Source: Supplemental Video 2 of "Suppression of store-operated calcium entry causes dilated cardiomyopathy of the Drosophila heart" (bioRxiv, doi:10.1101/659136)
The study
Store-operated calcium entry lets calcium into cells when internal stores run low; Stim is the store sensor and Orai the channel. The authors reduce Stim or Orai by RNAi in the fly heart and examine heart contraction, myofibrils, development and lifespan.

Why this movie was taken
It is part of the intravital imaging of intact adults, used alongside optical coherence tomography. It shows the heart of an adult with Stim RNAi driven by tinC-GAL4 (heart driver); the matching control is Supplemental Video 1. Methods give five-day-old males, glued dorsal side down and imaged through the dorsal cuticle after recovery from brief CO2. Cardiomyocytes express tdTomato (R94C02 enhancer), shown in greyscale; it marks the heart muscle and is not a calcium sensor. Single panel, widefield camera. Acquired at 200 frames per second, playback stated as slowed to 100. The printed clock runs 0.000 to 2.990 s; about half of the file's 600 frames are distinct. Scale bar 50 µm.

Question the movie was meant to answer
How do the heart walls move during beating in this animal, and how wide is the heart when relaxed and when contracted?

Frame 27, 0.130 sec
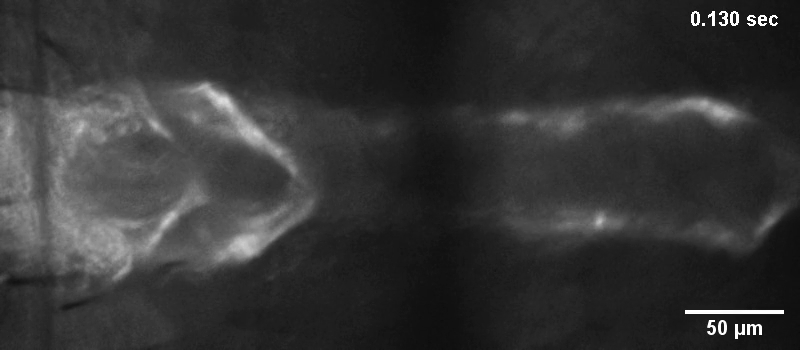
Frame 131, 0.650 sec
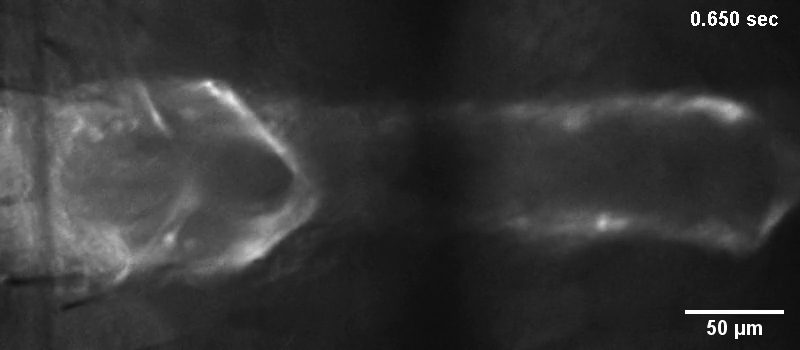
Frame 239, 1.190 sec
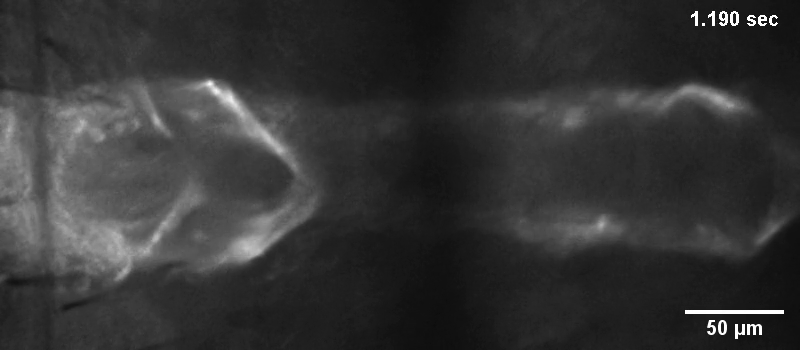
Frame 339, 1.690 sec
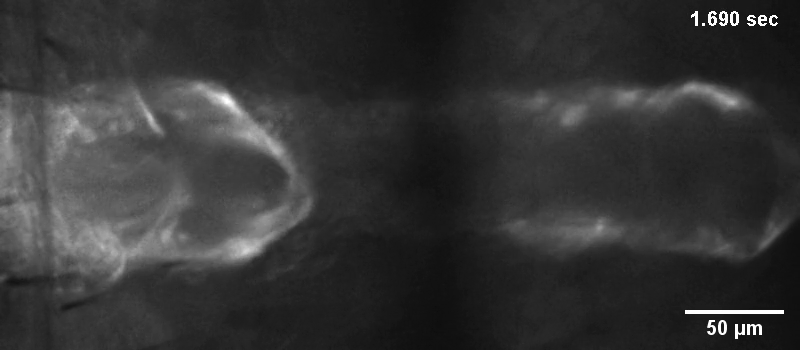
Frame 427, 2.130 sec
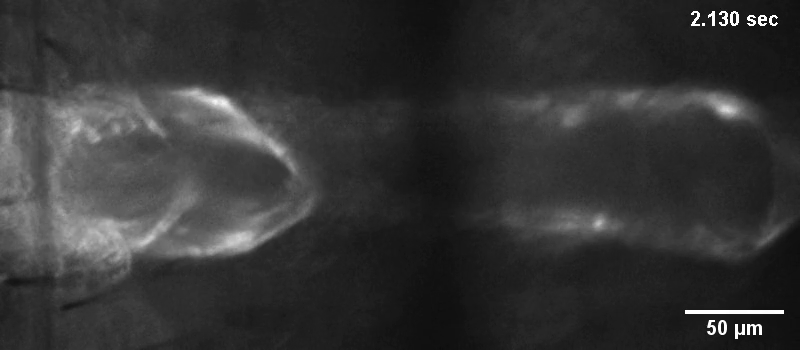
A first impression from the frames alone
Small early inward shoulders in some long diastoles may be failed conical beats that foreshadow the takeover. Frames: in the kymograph, several pre-reversal diastoles carry a shoulder, with the wall partly drawn in and held before the main contraction (near frames 72-82, 205-217 and most clearly 390-405). Others are simple peaks. The notes describe early strip tightening in the longer pauses near 1.04 and 1.97 s. Inference: a second pacemaker at the conical end may already fire weakly, whenever the leading end is late, seconds before it takes control. Reversal would then be competition between two oscillators with similar periods rather than an abrupt switch.

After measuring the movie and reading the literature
Long fly-heart pauses show a small inward draw
In one Stim-RNAi fly the front chamber of the heart narrows by about 4-5 µm in the three longest of 15 pauses between beats, but whether this is passive settling, muscle tone or a failed beat cannot be told from a muscle-marker movie.

The test that would settle the cause, calcium or voltage imaging at the front of the heart, cannot be run on a muscle-marker movie. And one check went against my preferred reading: the control fly has 7 pauses as long as those here and none shows a comparable shoulder (at most 0.7 pixels).

What is seen. The adult insect heart can reverse its direction. In this one Stim-RNAi fly, 15 measured pauses precede a switch near frame 440 from tube-first to cone-first beating. In 3 of the 15 pauses, ending at frames 78, 212 and 402, the left, probably conical, chamber narrows by 8-10 pixels (about 4-5 µm) before the tube contracts. These are the three longest pauses. Nine of the other 12 show under 2 pixels. Both walls move inward in all three, which rules out simple sideways shift. Depth rises with pause length (Spearman 0.88), whatever onset threshold is used. The inner strip brightens before the tube contracts in the same three pauses only. The first reader's observation is therefore confirmed.

What is untested is the cause. I favour settling after filling (about 50%): a prompt next beat would hide it and a late one would reveal it, which by itself gives the correlation. The strip half-rise falls about 12.7 frames after the previous relaxation (SD 1.15), and is looser relative to the next tube onset (SD 2.86). But most of that contrast comes from the three long pauses, and one strip box did not reproduce it. At equal elapsed time the three deep shoulders are already deeper than other pauses, so no single passive curve explains all.

Failed cone beats remain possible (about 20%). In favour are the early strip and the likeness of the last shoulder to the draw-in at frames 426-431 (r 0.56). Against it, shoulders move at a fifth to a third of contraction speed, do not deepen towards the switch (rho 0.13), and 2 of 3 are followed by ordinary tube-first beats. The absence of relaxation is weak evidence, since the next beat comes too soon. With one reversal, foreshadowing cannot be tested: only 1 of 3 deep shoulders came just before it.

The narrowing and re-opening at frames 426-438 is a stronger candidate for a partial beat, outside this claim.

The paper's text, legends and the figure of this fly (S3) report none of this. The nearest opened papers describe reversal, not this draw-in. The result is a small, real motion in one fly, with cause open.

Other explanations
1. Failed cone-first beats (about 20%). For: strip brightening precedes the tube in exactly the 3 deep-shoulder pauses; depth at 9-11 frames tends to go with longer pauses (rho 0.45-0.70, p 0.08-0.09); the last shoulder resembles the f426-431 draw-in (r 0.56 in the cone, 0.66 in the strip region); the only control draw-in is also before its change; a fixed delay could be an oscillator reset by each beat. Against: 2 of 3 deep shoulders are followed by ordinary tube-first beats; no growth towards reversal (rho 0.13); slow rate and flat hold; cone pattern differs from established cone-first beats (r 0.04-0.28), though shape and focus had changed by then. Lack of relaxation is weak evidence, because the next beat arrives 6-10 frames later, before a normal cone contraction (about 11 frames to its minimum) would relax.
2. Graded rise in wall tone, active but not a beat (about 20%): fits the depth variation; not separable from recoil with a muscle label.
3. Focus or out-of-plane motion (about 10%): symmetric wall motion argues against it; widefield cannot exclude a share.
Separate event, outside the claimed frames: at f426-438 the cone goes 165 to 138 px, holds about 8 frames and re-opens to 163 before the first strong cone-first beat. Partial beat or emptied resting state: undecided.

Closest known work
Nearest opened: PMC2944847, mosquito heart alternating anterograde and retrograde periods, with reversal listed across insects including flies. Same: end-to-end reversal. Differs: mosquito, 27-43 frames/s, no diastolic shoulder in the passages read.
PMC11925464 (opened): adult Drosophila valves permit periodic retrograde flow, citing Wasserthal 2007 and Sláma 2010. Differs: concerns valves; no pre-reversal draw-in in the passages read.
PMC6121077 (opened): mosquito retrograde flow and conical-chamber anatomy; no such event in passages read.
PMC8623483, PMC10744189 (opened): nothing relevant matched.
PMC6447591: title and opening only.
Left as new: only the measured draw-in in long pauses of one fly. From memory, not read: Dulcis and Levine on retrograde contractions; Wasserthal 2007; Sláma 2010. These could already show it.

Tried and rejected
- Translation across the line: rejected, both walls move in (3 of 3).
- Splice or repeated frames: none seen. Control and Stim movies both change near f437-440 and then beat at similar times, unexplained; clip choice is possible.
- Shoulder depth predicting the next interval: not significant (rho -0.43, p=0.12).
- Depth at a fixed early time predicting pause length: positive, not significant (rho 0.45, 0.61, 0.70; p 0.08-0.09). Runs against pure truncation.
- Control test of settling: came out against it as a general feature (0 of 7 long pauses).
- Depth against order in the movie: rho 0.13, no trend.
- Pattern matching: indecisive; references include wave onset or changed focus. In the tube the shoulders match the f424-431 draw-in (r 0.74-0.81), which does not favour settling.

